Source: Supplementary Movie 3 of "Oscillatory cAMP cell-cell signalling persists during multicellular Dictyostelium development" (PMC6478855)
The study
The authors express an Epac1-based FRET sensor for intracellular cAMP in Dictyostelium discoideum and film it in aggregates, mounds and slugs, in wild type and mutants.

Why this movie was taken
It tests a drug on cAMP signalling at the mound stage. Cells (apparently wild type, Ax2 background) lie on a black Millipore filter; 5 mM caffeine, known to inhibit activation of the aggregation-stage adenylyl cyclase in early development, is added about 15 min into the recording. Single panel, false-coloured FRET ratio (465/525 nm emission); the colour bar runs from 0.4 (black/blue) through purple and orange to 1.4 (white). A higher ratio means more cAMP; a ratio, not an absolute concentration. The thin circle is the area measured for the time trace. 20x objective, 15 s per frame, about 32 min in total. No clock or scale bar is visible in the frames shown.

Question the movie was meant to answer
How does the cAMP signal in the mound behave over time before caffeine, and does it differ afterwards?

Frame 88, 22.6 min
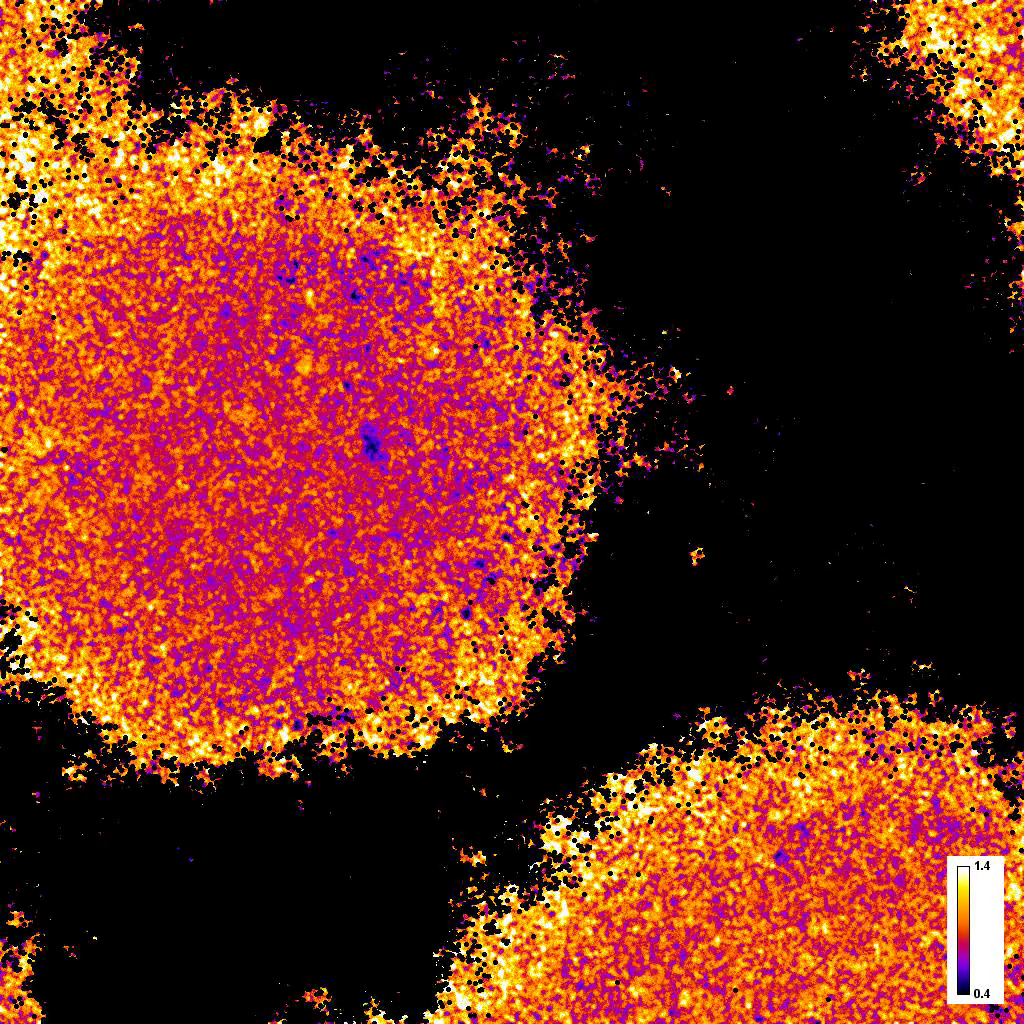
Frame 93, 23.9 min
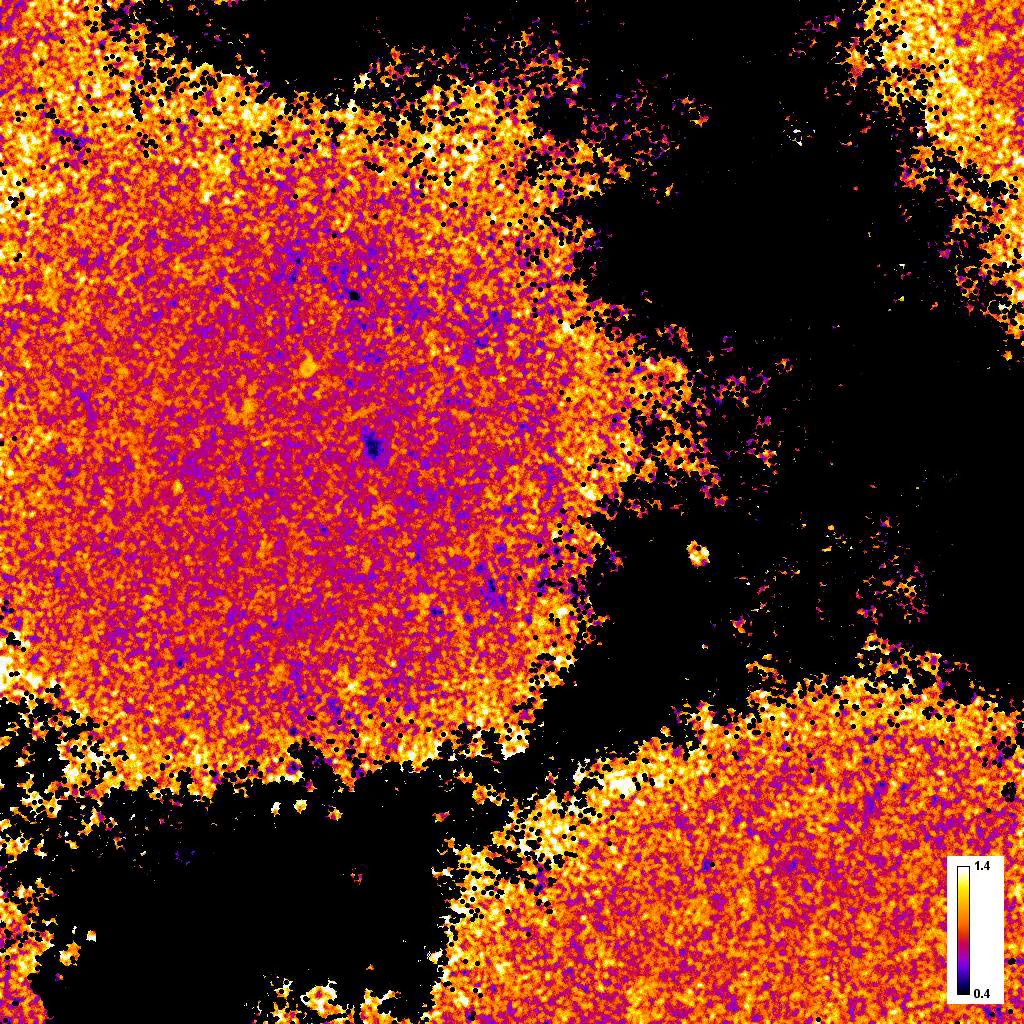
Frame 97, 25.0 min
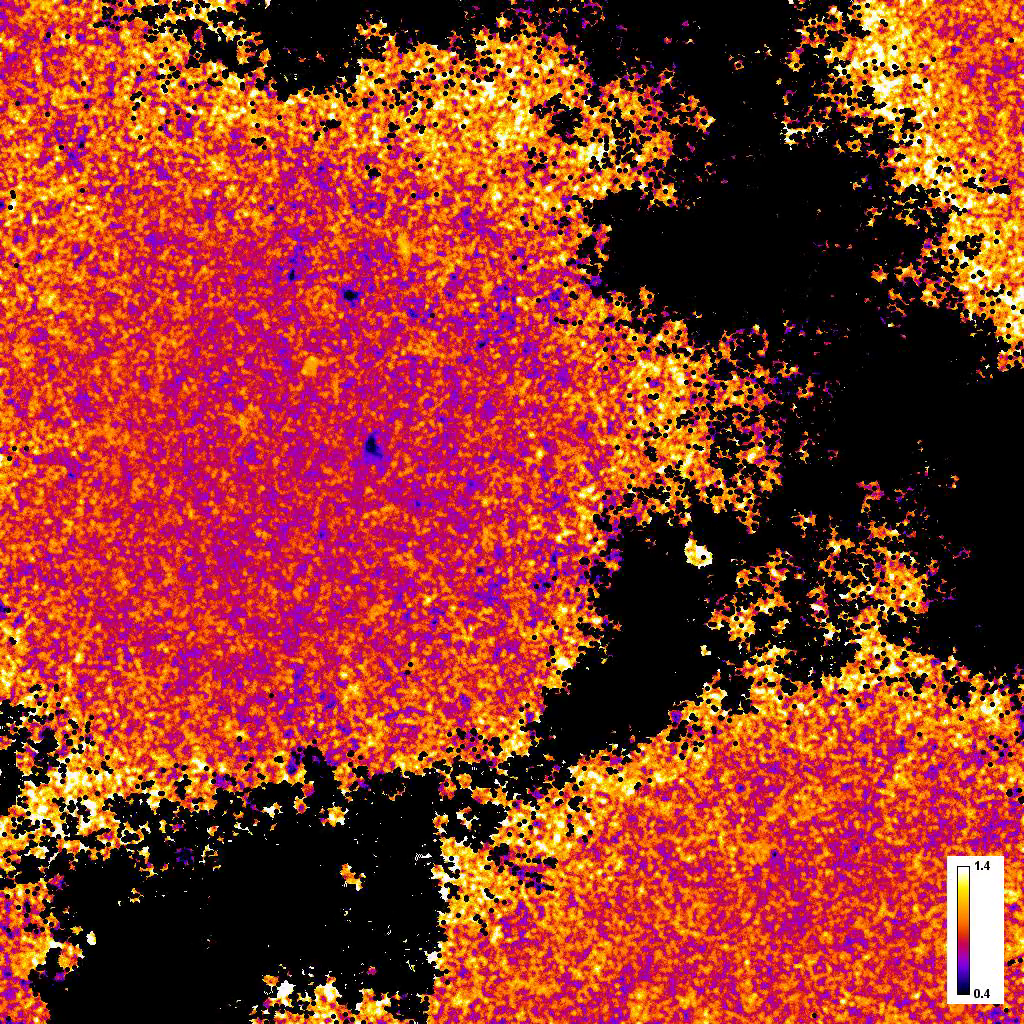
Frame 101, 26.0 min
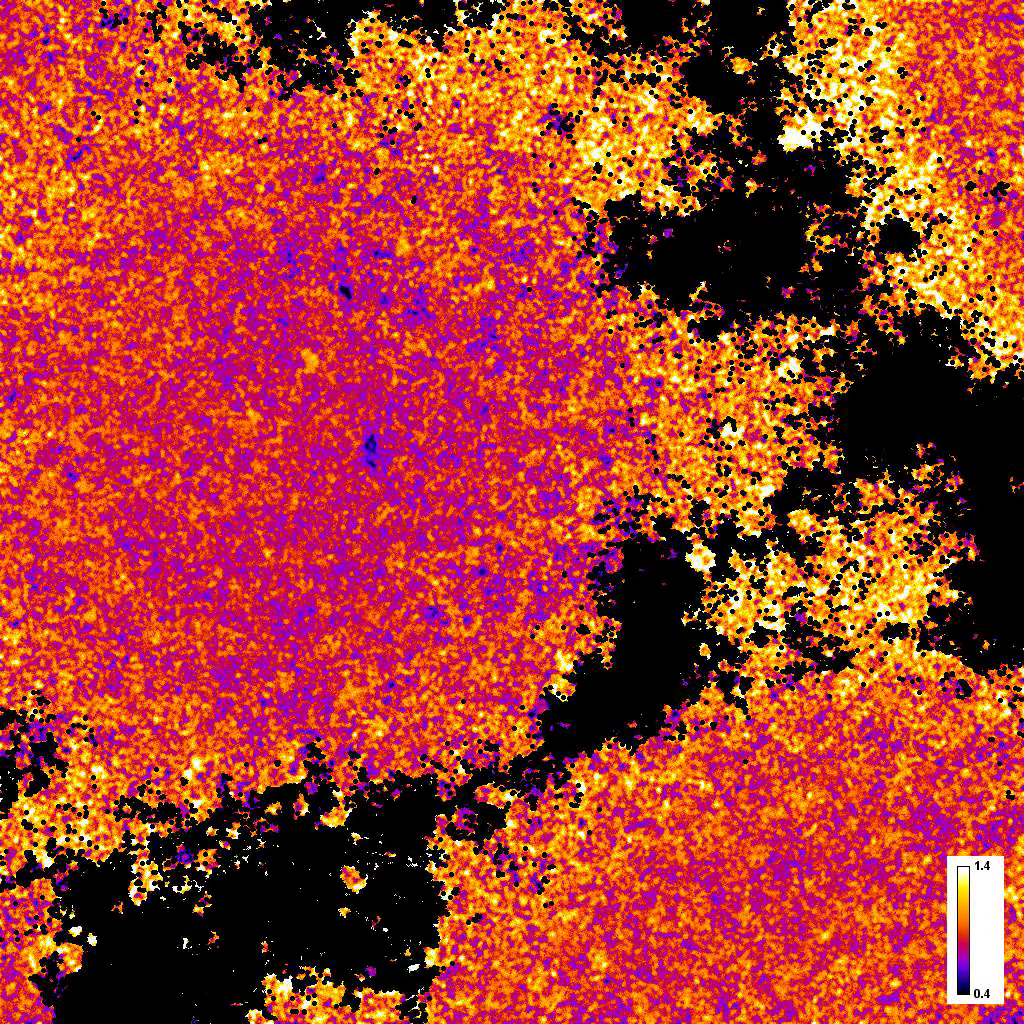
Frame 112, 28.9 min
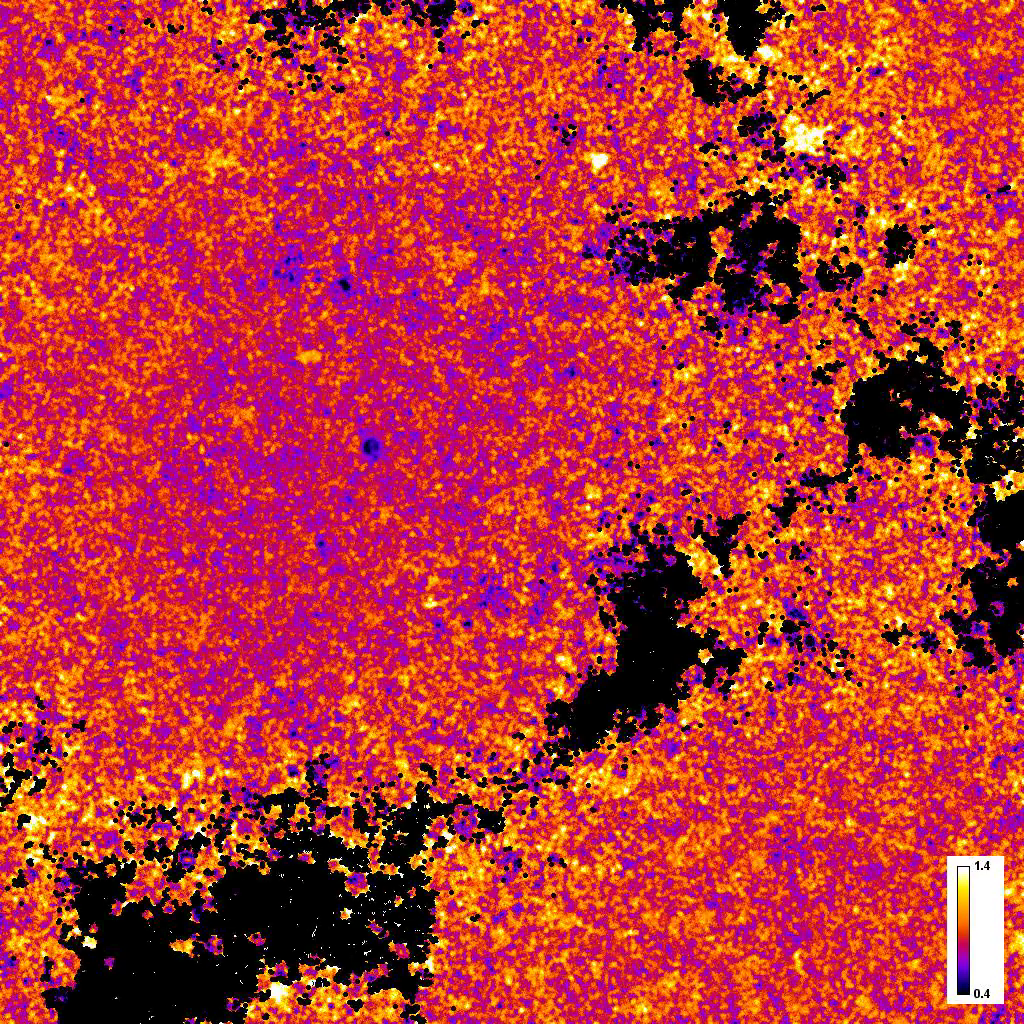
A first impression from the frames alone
Small ratio rises keep roughly the baseline interval under caffeine. Seen, from the running notes: after the presumed caffeine addition the neighbouring mound shows rises of only about 0.03 to 0.05, peaking near 23.3, 27 and 30.2 min. The 3.4 to 3.7 min intervals match the 3 to 4.4 min cycle before the drug. Inference: caffeine may cut the gain of the relay (receptor-driven ACA activation) while the clock set by adaptation and RegA keeps running. Established: reports cited in the notes say caffeine lowers both amplitude and frequency, so an unchanged interval would be unexpected. Caution: only three rises, and part of the change follows focus and graininess.

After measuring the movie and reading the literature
Weak cAMP pulses remain in a caffeine-treated mound
In one of four slime-mould mounds in view, three weak pulses of a cAMP signal about 3.6 minutes apart were still clearly visible after caffeine, while the large mound beside it lost its waves.

What cannot be tested comes first. This is one movie with no raw channels, no vehicle control and no known local dose, and no other caffeine movie among those opened. Cause and mechanism stay untested.

What is seen: before caffeine both well-framed mounds carry cAMP waves; in the neighbour, at lower right, they sweep right to left. After caffeine the large mound's interior amplitude falls from 0.025 to 0.002, in line with Fig. 1e. The neighbour keeps a clear rhythm: three rises near 23.3, 27 and 30.5 min, the first weak, the last two mostly 0.02-0.04. This is 1 of 4 mounds in view; top left is ambiguous. A 3.55 min cycle gives R2 0.96 and beats 400 of 400 red-noise surrogates. That test is not specific, since the large mound passes at 5.05 min with a much smaller amplitude; agreement between sub-areas carries more weight. On the flank the cycle is weak and depends on detrending.

'Keeps the baseline interval' depends on which baseline. The neighbour's own period shortened before the drug, from 3.60 to 2.85 min. Afterwards it is 3.55 (3.45-3.65), equal to the start and longer than the last pre-drug minutes. Two intervals under drift can show neither a conserved clock nor slowing by caffeine. Amplitude fell from about 0.05 to 0.021 at x 640-760, but not at x 840-880. The delay across the mound fell from 2.0 to 0.7 min.

Focus is the main rival. Ratio depends on intensity in the transient after drug addition, and near-synchrony invites suspicion. Yet including mask and noise measures barely alters the residual (0.0203 to 0.0199), and the large mound does not share it. These are proxies, not raw intensity.

I favour incomplete ACA inhibition, or early recovery, in this one mound. The drug was pipetted onto the filter above inverted cells, so unequal exposure is plausible but inferred. That partly supports the reader's idea of lower gain; the claim about adaptation and RegA has no measurement behind it.

The paper says oscillations stop immediately and plots only the large mound; the neighbour is not mentioned in the caffeine passages read. The nearest opened paper, PMC4938087, already says mild caffeine inhibition leaves slower oscillations. What is left is a weak, nearly synchronous rhythm in one mound, worth repeating with locked focus and raw channels.

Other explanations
1. Optical (focus or intensity) artefact, about 0.2. For: ratio rises to about 1.09 at 16-22 min while the bright mask shrinks and noise grows; the residual is nearly synchronous; the top-left region has a similar rhythm nearly in phase. Against: adding noise and two mask measures as covariates leaves amplitude 0.0203 to 0.0199 and R2 0.96; the large mound lacks the rhythm. These are proxies, so not excluded.
2. Gain cut with clock untouched (first reader), about 0.15. For: post-drug 3.55 min equals the first pre-drug window. Against: it is about 0.7 min longer than just before the drug, with intervals that do not overlap. A jump or a reset cannot be separated from drift with 2 intervals, and neither RegA nor adaptation was measured. It can coexist with partial ACA inhibition.
3. Non-ACA source or sensor cross-talk, about 0.03. No direct test; late tsACA frames show no rhythm.
4. Slow noise, about 0.02. Against: sub-area agreement; for: surrogate test not specific.

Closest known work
PMC4938087 (opened) is nearest: it says mild inhibition of cAMP synthesis by caffeine lengthens the period, citing Siegert & Weijer 1989 (not opened). Same: oscillation survives partial block. Differs: aggregation stage; here lengthening holds only against the last pre-drug minutes.
PMC3488011 (opened): introduction says caffeine lowers amplitude and frequency of cAMP signals. Differs: tip formation; passages read show no cAMP imaging.
PMC6345914 (opened): 4 mM caffeine causes severe defects in early-aggregation oscillations; no residual period in the passages read.
PMC3341216, PMC5874059, PMC10865387 (opened): no residual rhythm in the passages read. PMC3120019 was not available.
Left as new: a weak, nearly synchronous residual rhythm inside one mound beside one that went quiet.

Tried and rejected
My first conclusion that caffeine slowed the neighbour: withdrawn, because its pre-drug period was drifting and the post-drug value equals the first window. 'Unchanged interval': not established, for the same reason. My first dismissal of the flank: softened, because cubic detrending finds a weak cycle. Left part of the neighbour: p 0.15 quadratic, 0.003 cubic. Whole-field flicker: rejected by the quiet large mound. Mask oscillation at 3.55 min: amplitude 0.006 or less, R2 up to 0.28 (0.52 for the whole frame with quartic detrending, amplitude 0.003). Noise-based proxy: amplitude 0.0012, R2 0.17, in phase; alone it could give about 0.008 at the transient's slope, but as a covariate it removes almost nothing. Lateral drift: under 2 px. Top left: one larger region gives 3.60 min, p 0.000, but smaller patches give mixed phases and R2 0.11-0.64, and smoothed data show one peak; counted as ambiguous. Rings in the large mound's phase map have low R2. The fit does find the obvious pre-drug waves (R2 0.88).

